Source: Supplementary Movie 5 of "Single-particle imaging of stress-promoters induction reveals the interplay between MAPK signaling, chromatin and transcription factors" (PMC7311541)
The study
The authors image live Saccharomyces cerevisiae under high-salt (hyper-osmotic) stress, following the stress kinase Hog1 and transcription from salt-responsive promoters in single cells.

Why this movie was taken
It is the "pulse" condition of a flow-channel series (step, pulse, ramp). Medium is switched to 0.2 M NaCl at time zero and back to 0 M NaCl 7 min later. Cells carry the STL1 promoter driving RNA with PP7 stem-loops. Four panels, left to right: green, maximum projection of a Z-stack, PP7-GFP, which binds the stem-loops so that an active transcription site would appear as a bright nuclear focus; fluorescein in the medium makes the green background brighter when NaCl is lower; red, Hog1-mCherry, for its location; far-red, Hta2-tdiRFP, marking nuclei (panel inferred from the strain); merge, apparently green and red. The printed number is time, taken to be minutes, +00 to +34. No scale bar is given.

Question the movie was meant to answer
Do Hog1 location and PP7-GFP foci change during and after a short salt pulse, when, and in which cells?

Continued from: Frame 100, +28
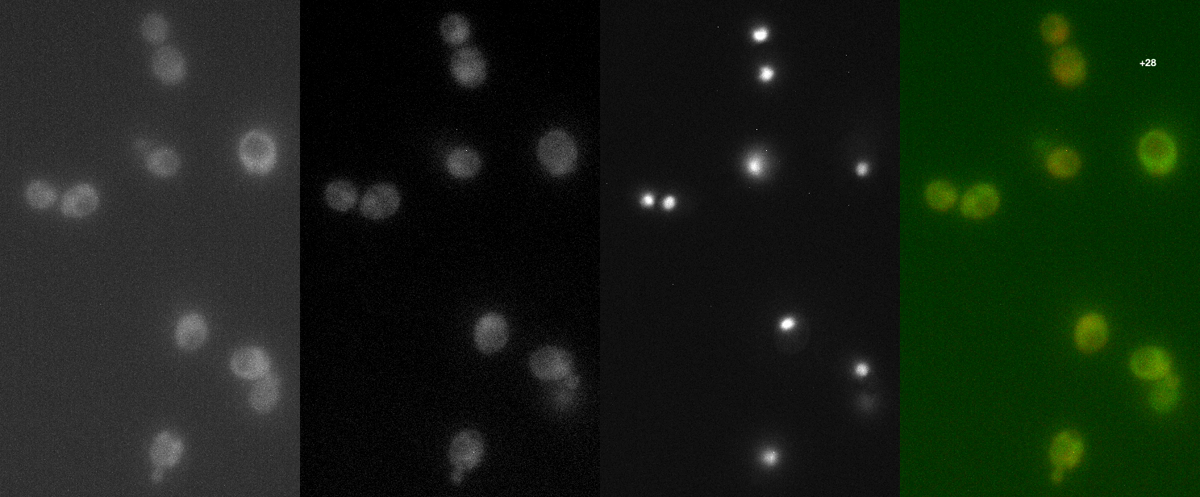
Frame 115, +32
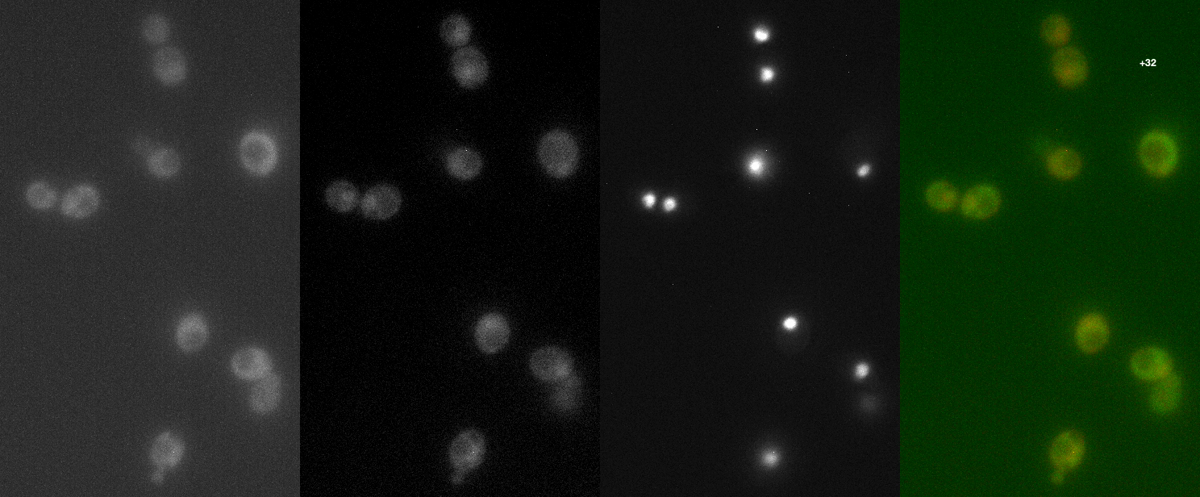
The cells remain at rest about 25 min after salt removal, and the single wave of HOG signalling and STL1 transcription has no echo. Hog1-mCherry stays distributed across cytoplasm and nuclei. Its average nuclear excess creeps up slightly, to about 1.4 to 1.5-fold against 1.9-fold in salt. This is probably bleaching of the dimming mCherry against residual signal from the nuclear marker, since a similar value is reached late in the step experiment. PP7-GFP forms no persistent focus, even in cells that fired during the pulse. Fluorescein stays steady, so there is no sign of a new osmotic cue.

The isolated cell's nucleus changes from oval to compact and round by about +32, still as one Hta2 mass. This reversal supports turning or a focus change over the start of division. The largest cell's nucleus looks slightly elongated at times, including now, but does not separate into two.

The lobe in the lower pair loses its distinct outline soon after +28, so its identity stays open. The lowest cell's bud keeps the length it had reached by about +24, without measurable growth in this interval.

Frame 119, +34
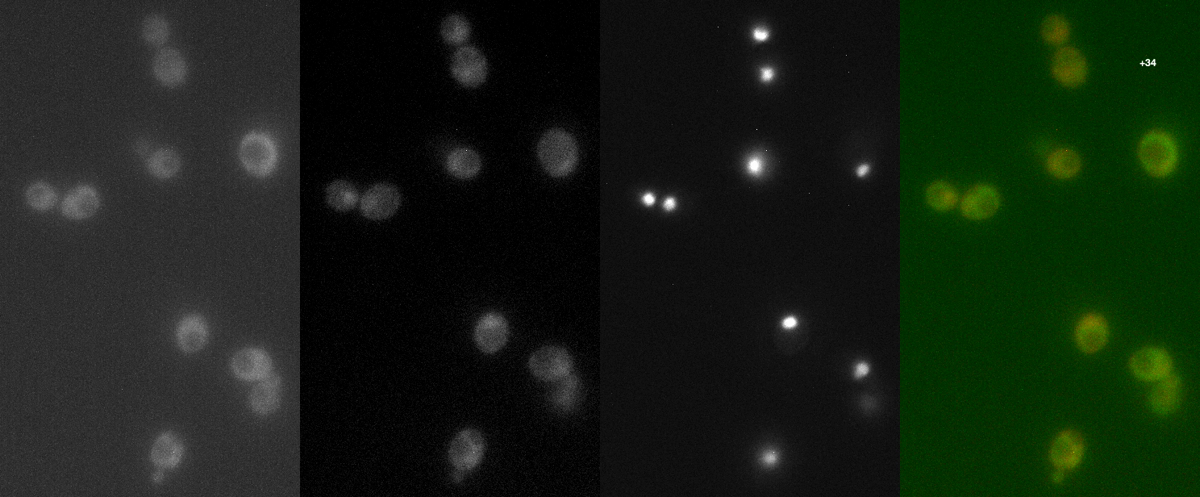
The cells end the movie at rest, about 27 min after salt removal, with STL1 still off and no general return of HOG signalling. Hog1-mCherry remains distributed across cytoplasm and nuclei. One exception is the smaller cell of the left pair: in the last Hog1 image it shows a clear nuclear enrichment, almost as strong as during the pulse. It is seen at one time point, in one cell, from dim signal, with no PP7-GFP focus and no change in fluorescein. It may be a spontaneous fluctuation or noise, and the movie ends before this can be decided.

The isolated cell's single nucleus looks slightly oval again, which further supports turning or focus drift over division. The lowest cell's bud, longer than at the start, shows no further growth.

Across the movie, the pulse gave one nearly synchronous wave of shrinkage and nuclear Hog1, from about +02 until shortly after washout. STL1 foci began at different times in six of ten cells, from about +04, and were gone by about +11. Hog1 entry therefore probably permits firing, while slower promoter steps set each cell's delay; sustained firing probably needs continued Hog1 input.

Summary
Yeast cells sense salt-driven water loss through the HOG pathway. From other work, activated Hog1 accumulates in the nucleus and helps switch on STL1, whose product imports glycerol. Here, Hog1-mCherry is spread through the cells at +00. Late in +01 the fluorescein drop marks salt arrival and all ten cells shrink by about 12% in outline area at once. By +02 Hog1 peaks at the Hta2-marked nuclei. STL1 responds later and less uniformly: PP7-GFP foci appear from about +04 in the isolated cell, +05 in the largest, +06 in three others and +07 in the late responder. At washout, between +06 and +07, the cells regain their size within about half a minute, and Hog1 leaves the nuclei by +08, probably through dephosphorylation and export. The last foci outlast it by about 2 min, probably as engaged polymerases finish, and are gone by about +11. No second wave of foci follows to +34. The pathway thus tracks the salt closely, while slower, probably partly random promoter steps spread the transcriptional response.

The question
Yes, both change. Hog1 becomes nuclear by +02 in all ten cells, though weakly in the one out of focus, and disperses by about +08. PP7-GFP foci appear in six of ten cells between +04 and +07 and disappear between about +08 and +11, with no lasting return. I saw none in the upper cell of the top pair, the larger cell of the left pair, the lower cell of the lower pair or the lowest cell, although all had nuclear Hog1.

The answer is clear for timing and reversibility, but partial for which cells respond: faint foci, one blurred nucleus and few cells limit the count. In the study's step experiment, where salt stays on, Hog1 is still nuclear and several foci persist at +11, and both then decline by about +18. The early end here is thus probably due to salt removal, but dependence on Hog1 itself is inferred from timing alone.

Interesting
First, nuclear Hog1 strength does not obviously predict firing: the cell with about the highest nuclear excess, the upper cell of the top pair, never showed a focus, and another strong one fired last, at about +07, after salt had gone. Promoter chromatin may set the delay. Confidence is moderate to low with so few cells; two differently coloured STL1 reporters in one cell would separate promoter chance from cell-wide differences.

Second, the largest cell's probable vacuole collapses to less than half its area as salt arrives and reopens within a minute of washout, in step with the whole cell. Yeast vacuoles are known to release water and shrink in hypertonic medium and refill afterwards (PMC9282455). Confidence is moderate for the size change and low for any fragmentation; a vacuolar membrane marker with Z-stacks would test this.

Third, the lowest cell's small bud does not lengthen under salt, extends between about +11 and +24, then stalls. Growth may resume only after signalling ends, and imaging light or the cell cycle may later slow it. Confidence is low to moderate, because this is one bud and a tilt could contribute; compare bud growth with no-salt, equally illuminated controls and hog1 mutants.

